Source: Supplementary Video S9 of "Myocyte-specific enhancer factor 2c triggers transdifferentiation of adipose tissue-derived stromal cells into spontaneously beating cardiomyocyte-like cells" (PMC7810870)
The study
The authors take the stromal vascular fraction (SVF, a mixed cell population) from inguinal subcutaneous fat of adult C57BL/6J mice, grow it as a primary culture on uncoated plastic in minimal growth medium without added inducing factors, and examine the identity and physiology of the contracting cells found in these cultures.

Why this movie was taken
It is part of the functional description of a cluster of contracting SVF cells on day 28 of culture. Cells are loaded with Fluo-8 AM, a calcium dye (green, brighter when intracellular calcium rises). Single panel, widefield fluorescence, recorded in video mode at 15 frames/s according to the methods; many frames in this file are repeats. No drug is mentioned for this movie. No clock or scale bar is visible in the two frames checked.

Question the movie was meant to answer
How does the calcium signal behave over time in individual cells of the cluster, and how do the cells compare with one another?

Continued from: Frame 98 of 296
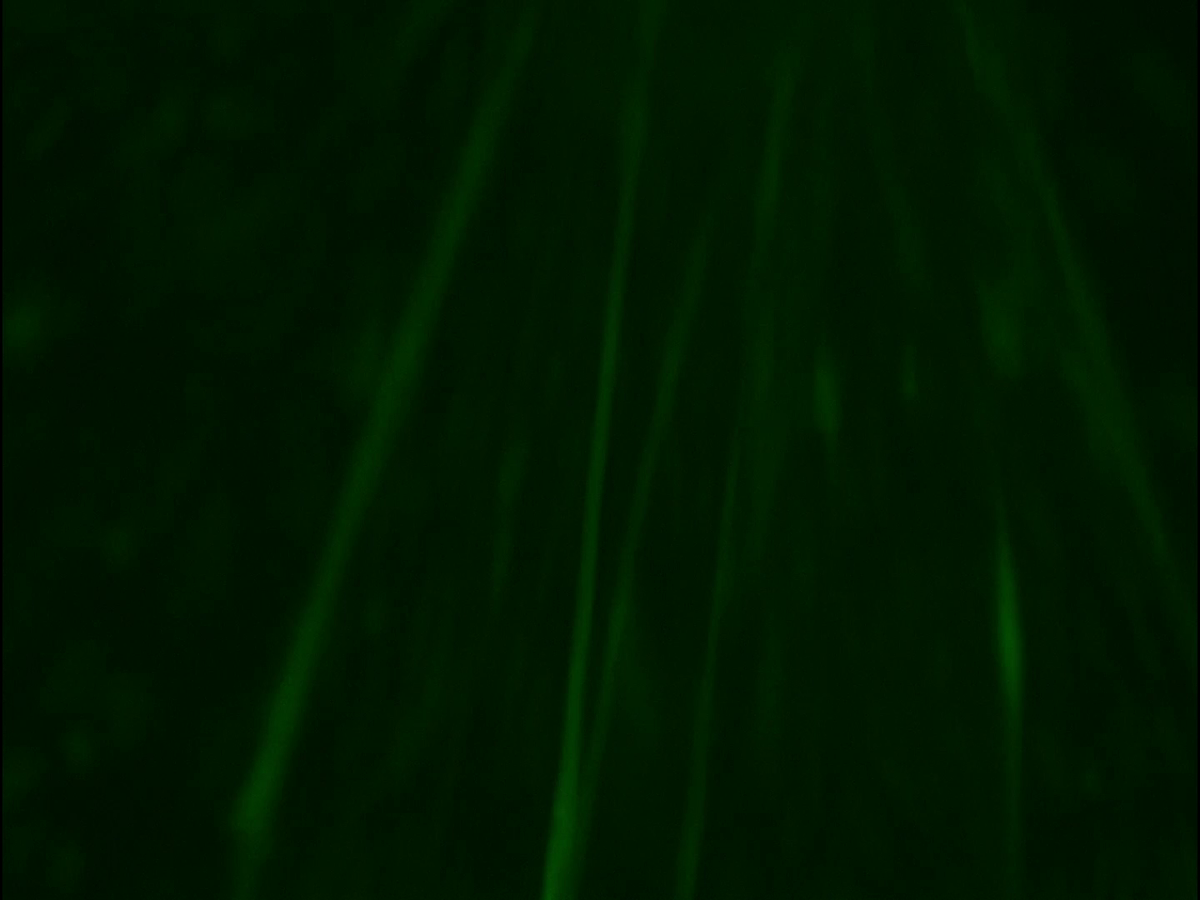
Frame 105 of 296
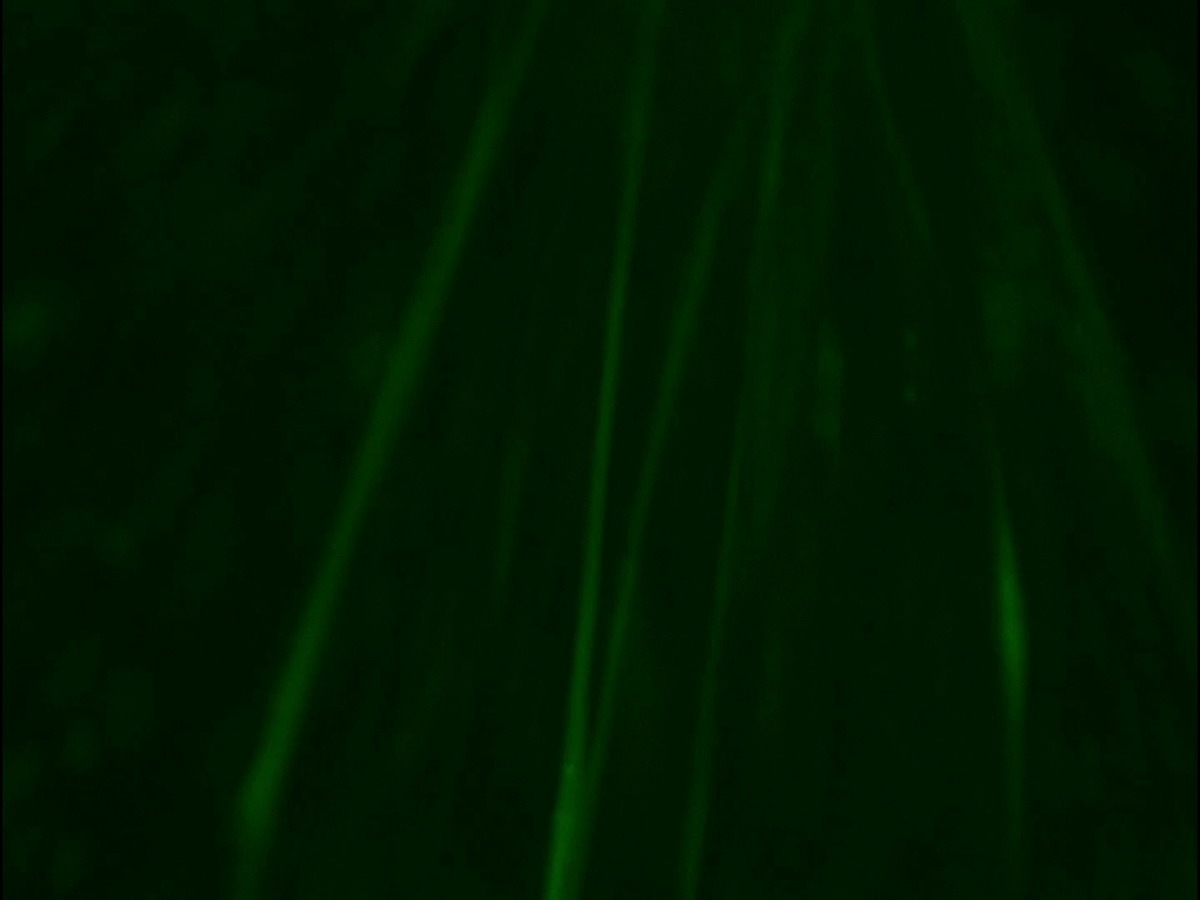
The cluster fires again before its main fibres have visibly cleared the last transient. Between two neighbouring distinct images, Fluo-8 rises along the upper part of the neighbouring central fibre and in the thin fibres near the convergence region, the cells that had faded most. The main fibres rise too, on top of their remaining calcium: the brightest central fibre by about a third and the left outer and lower-right fibres by about a fifth, each to its highest level so far or close to it. The dye is therefore not fully saturated, and calcium from two closely spaced releases probably adds up in the slowly clearing cells.

The cells shorten in the same step: the lower end of the left outer fibre and the bright part of the lower-right fibre shift toward the convergence region. The rounded body splits into two marks again, one at its resting place, so it had returned before this second pull. The spindle-shaped cell smears without brightening, so neighbours probably still drag it. The later unchanged picture is one repeated image.

This firing follows the last after 17 frames, much sooner than the earlier pause of 56, supporting an irregular but shared rhythm. A common trigger or coupling sets the timing, while each cell's own handling probably shapes its decay.

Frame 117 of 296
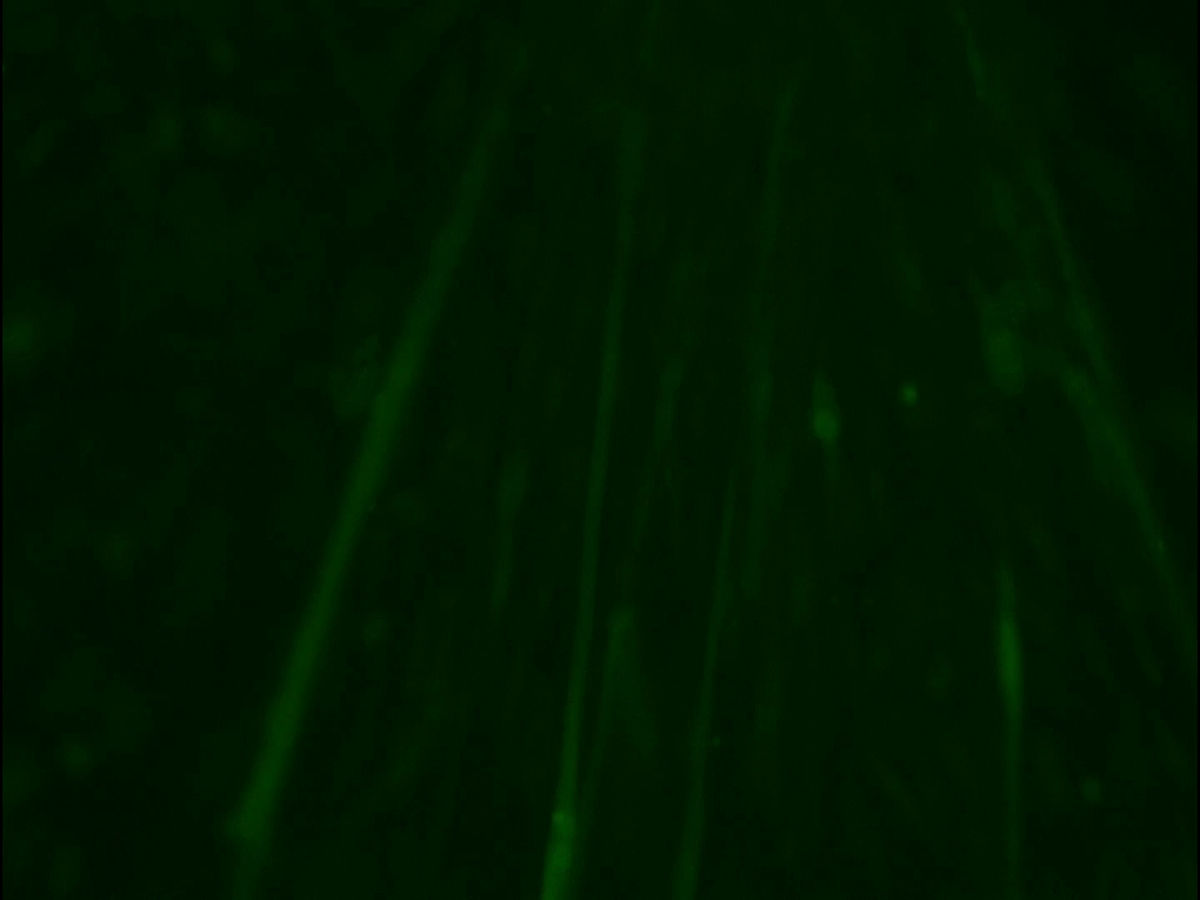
The cluster completes most of its relaxation after the last twitch, and no new firing is visible. Calcium falls first in the two central fibres: the neighbouring one loses nearly a third of its Fluo-8 signal, along its upper part, and the brightest one about a fifth, while the rounded body and spindle-shaped cell are still smeared. The left outer and lower-right fibres hold their signal through that phase, then dim as the cells lengthen. By then the neighbouring fibre is nearly dark, the brightest central and lower-right fibres have lost about half, and the left outer fibre only about a quarter. The lower-right fibre's bright part moves away from the convergence region, and the rounded body settles as one compact spot close to its resting mark.

The neighbouring fibre also faded early after the previous firing, so faster clearance or smaller release is probably a property of that cell, perhaps from its SERCA activity or store content. In the intact mouse heart too, neighbouring coupled cells differ considerably in calcium decay (PMC4290493). This refines my earlier view that calcium outlasts movement: that holds best for the left outer and lower-right fibres. The stromal cells stay visible and look sharper, so focus loss or bleaching cannot easily explain the dimming.

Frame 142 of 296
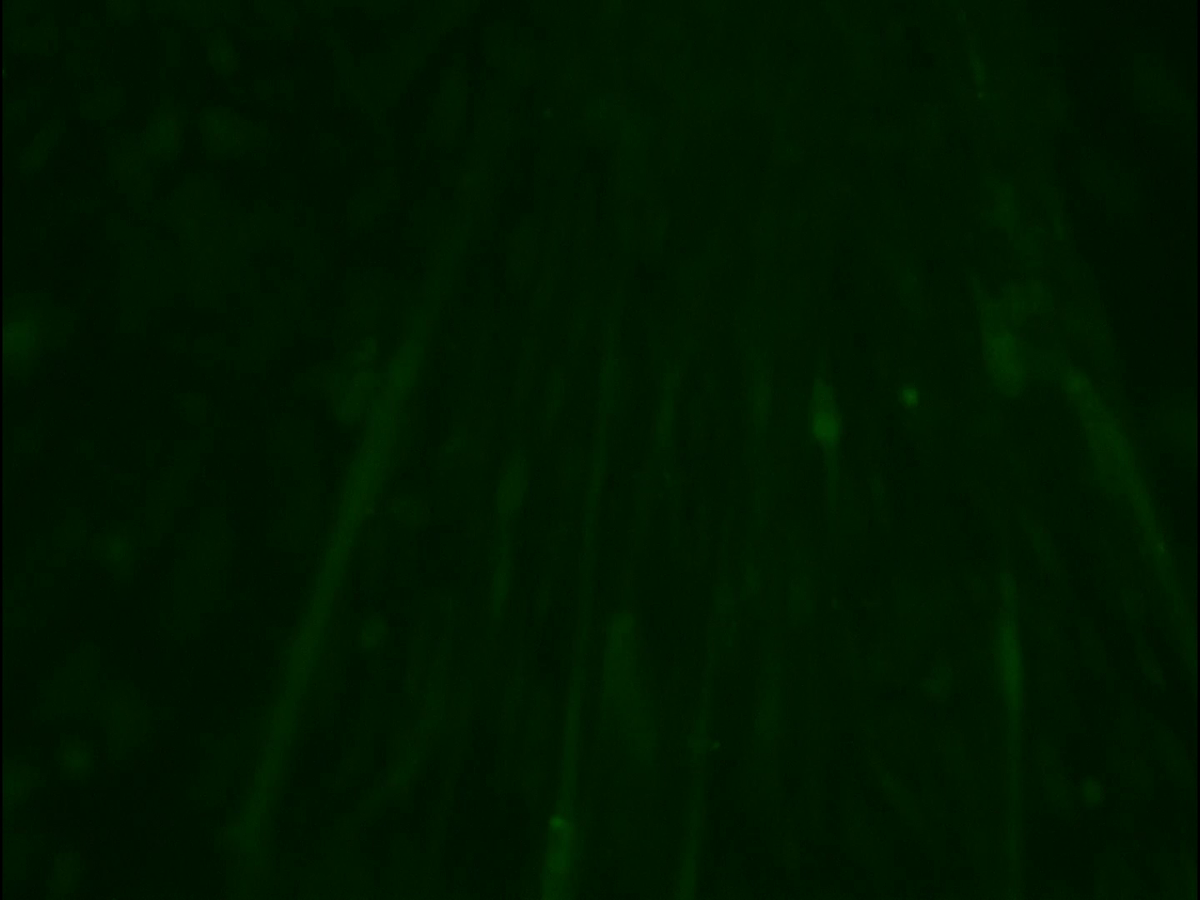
The responding fibres continue to clear calcium through a longer pause, and the cluster does not fire again. Fluo-8 falls in the left outer, brightest central and lower-right fibres, most clearly early in the interval, then more slowly. The thin central and upper-right fibres sink almost to background, especially toward the convergence region, where a thinner cell or poorer focus could hide the last signal. The thick right-hand cell, the spindle-shaped cell and the stromal cells keep theirs, so SERCA uptake and calcium extrusion explain the dimming better than bleaching.

The spindle-shaped cell, the rounded body and the bright spot on the central fibre still drift slightly away from the convergence region, so my last note called relaxation complete too early. This slow final lengthening is probably passive elastic recoil as the last crossbridges detach. The shared silence after a closely spaced firing fits an irregular common trigger: no responding fibre visibly fires alone during the pause.

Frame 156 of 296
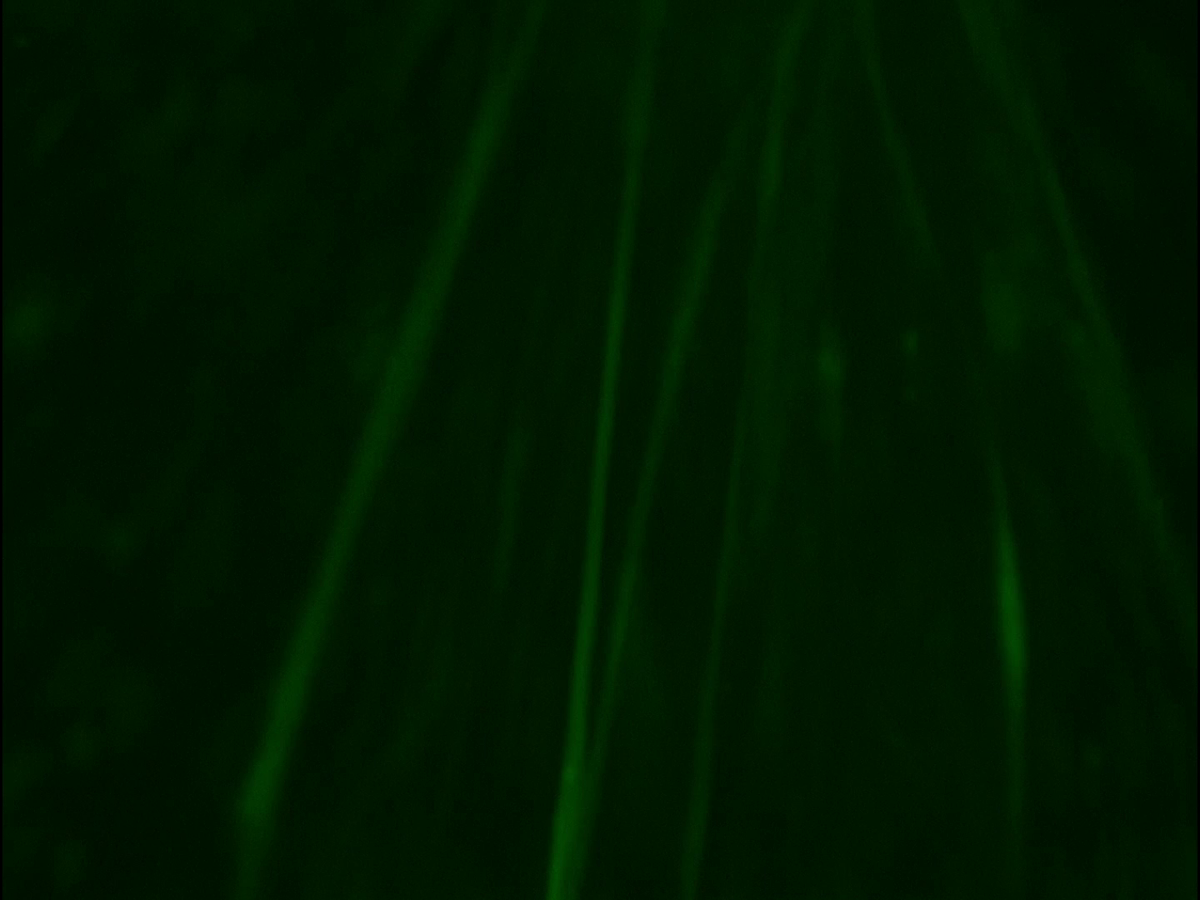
The cluster ends its pause by firing again, and the same fibres raise cytosolic calcium within one image step. Fluo-8 was still sinking just before, so no slow calcium ramp precedes the firing at this image spacing. It then jumps along the left outer, central, lower-right and thin upper-right fibres, and their segments near the convergence region reappear. No front is resolved, again fitting depolarisation with rapid sarcoplasmic reticulum release.

The neighbouring central fibre, which faded early after previous firings, lights up along most of its length. Its store can clearly still supply a strong release, which favours faster clearance over my alternative of a smaller release.

The fibres shorten too: the spindle-shaped cell smears toward the convergence region and the rounded body leaves a strong mark there and a faint one at rest, while neither they nor the thick right-hand cell brightens. The gap since the last firing is 48 frames, close to the earlier long one of 56 and about three times the short one of 17. The intervals are thus clearly unequal, and whether the trigger skips beats of a regular rhythm remains a guess. The later unchanged picture is repeats, not a calcium plateau.

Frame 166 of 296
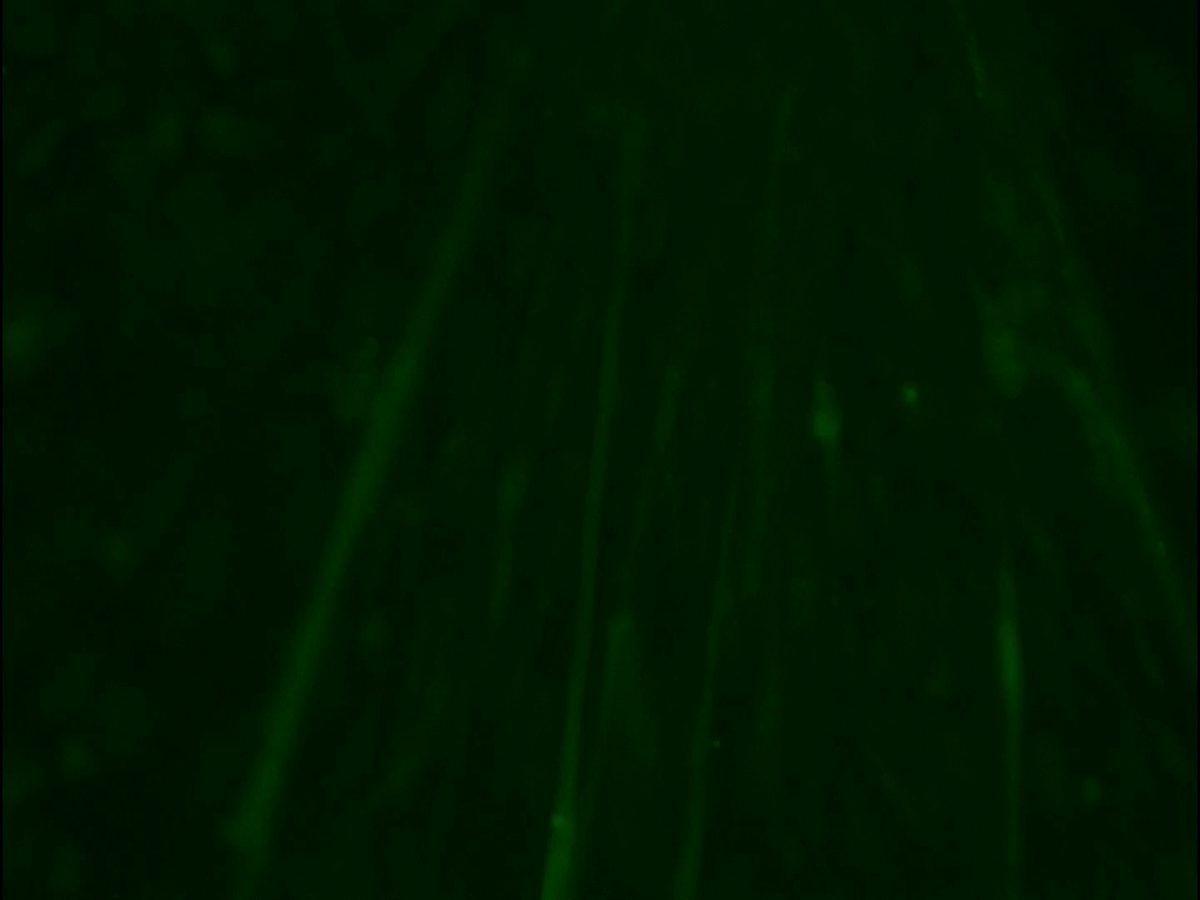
The cluster relaxes from the last twitch, and its cells clear calcium in the same order as after earlier firings. The neighbouring central fibre loses most Fluo-8 first, along its upper part, and the brightest central fibre loses about a third in the same step, while the left outer and lower-right fibres largely hold theirs. These slower fibres then dim too, and the segments near the convergence region and the thin upper-right fibre fade. A repeated order after a strong shared release again points to cell-specific clearance, perhaps differing SERCA activity, although that is untested here.

Most of the lengthening comes before the slower fibres dim: the rounded body goes from two marks to a short streak and the spindle-shaped cell swings back while the left outer and lower-right fibres are still bright. Both then become compact as those fibres dim. Fluo-8, which binds calcium tightly, may stay bright after calcium has fallen too low to sustain force. The thick right-hand cell and stromal cells do not dim, and no fibre refires.

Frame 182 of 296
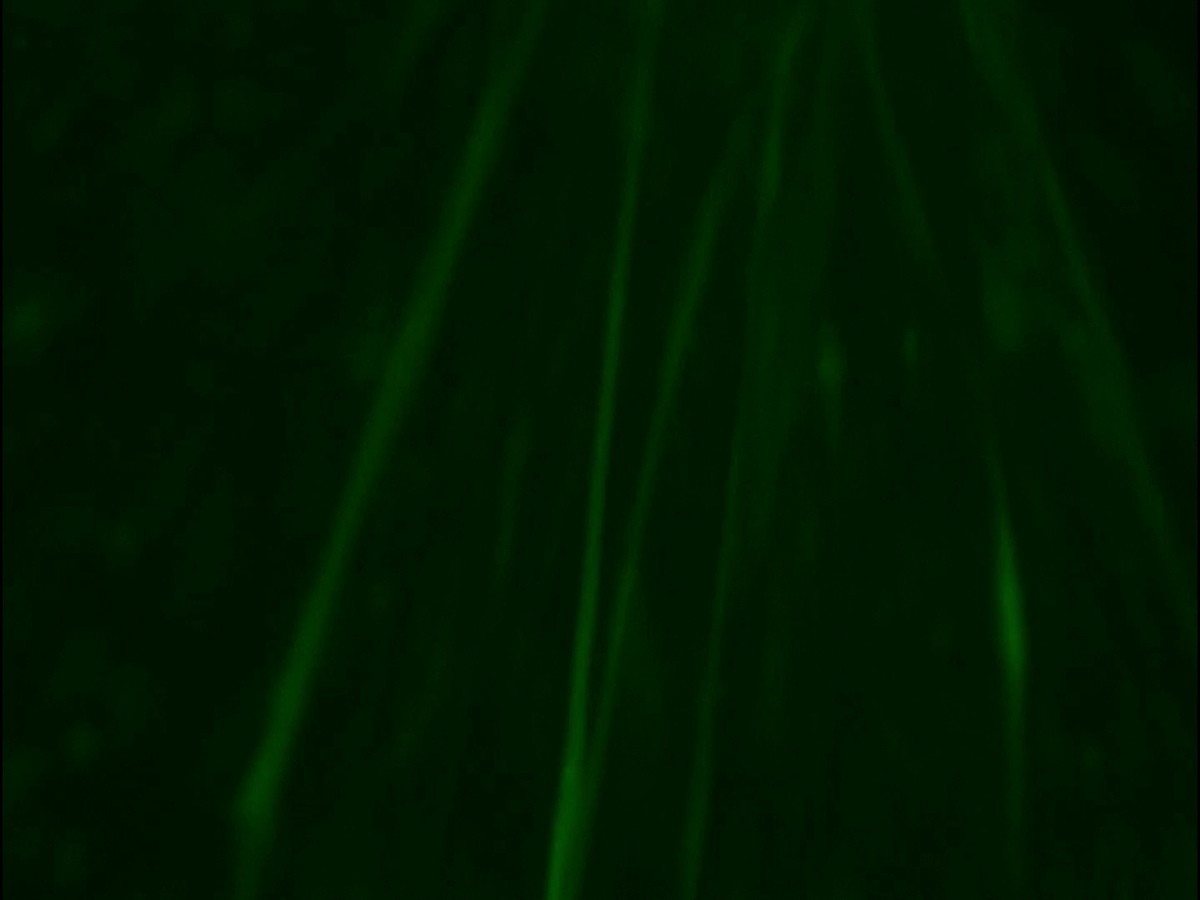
The cluster finishes clearing calcium, rests briefly, then fires again, with the same set of fibres rising within one image step. Fluo-8 first sinks slowly while the fibres hold position, and no ramp beyond small flicker precedes the jump. It then rises along the left outer, central, lower-right and thin upper-right fibres, and their segments near the convergence region reappear. The early-fading neighbouring central fibre lights up strongly again, so its store has refilled, which supports faster clearance in that cell.

This image probably catches the fibres already shortened. The rounded body and spindle-shaped cell each form mainly one mark, displaced toward the convergence region, and the left outer fibre's lower end shifts the same way. The spindle cell and the thick right-hand cell dim and blur, probably pulled out of focus by their neighbours.

The gap since the last firing seems intermediate between the earlier short and long ones, which weakens my skipped-beat guess. Joint firing persists despite variable timing, but still cannot separate coupling from a common trigger.

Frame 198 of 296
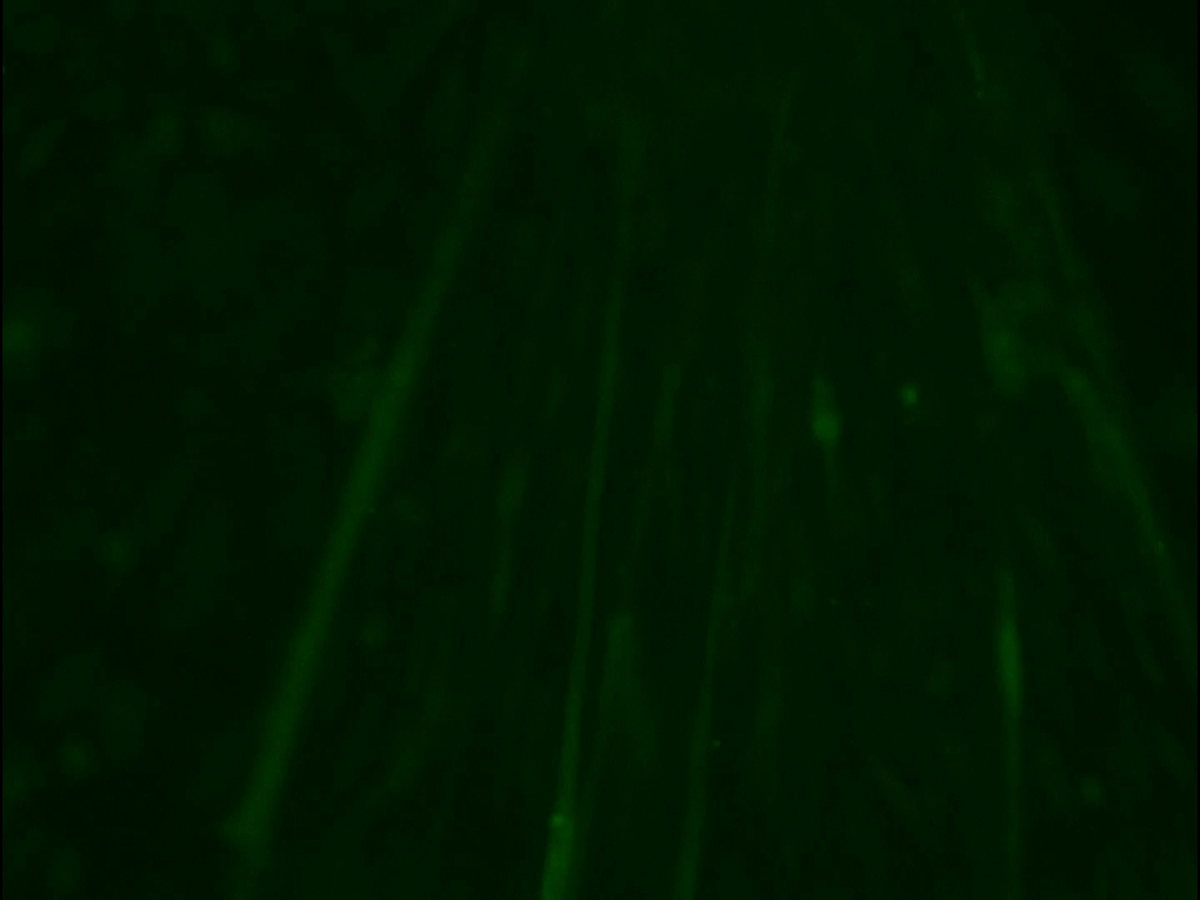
The cluster relaxes from its latest twitch, and its fibres clear calcium at different speeds without firing again. The neighbouring central fibre again loses most of its Fluo-8 signal along its upper part first. The brightest central fibre loses nearly half and the lower-right fibre about a fifth in that step, and the left outer fibre largely holds. These then dim further, while the segments near the convergence region sink almost to background and the thin upper-right fibre fades. The recurring order strengthens the case for stable differences in uptake or extrusion.

Most lengthening occurs in the first step, when the spindle-shaped cell and rounded body swing away from the convergence region. A smaller drift follows as calcium keeps falling, consistent with low residual force or elastic recoil. As in the last relaxation, the brightest central fibre is already dimming during the main swing while the left outer fibre is not, so how far calcium outlasts movement depends on the cell.

The spindle cell and thick right-hand cell sharpen and regain signal, supporting focus displacement, not calcium change, as the cause of their earlier dimming.

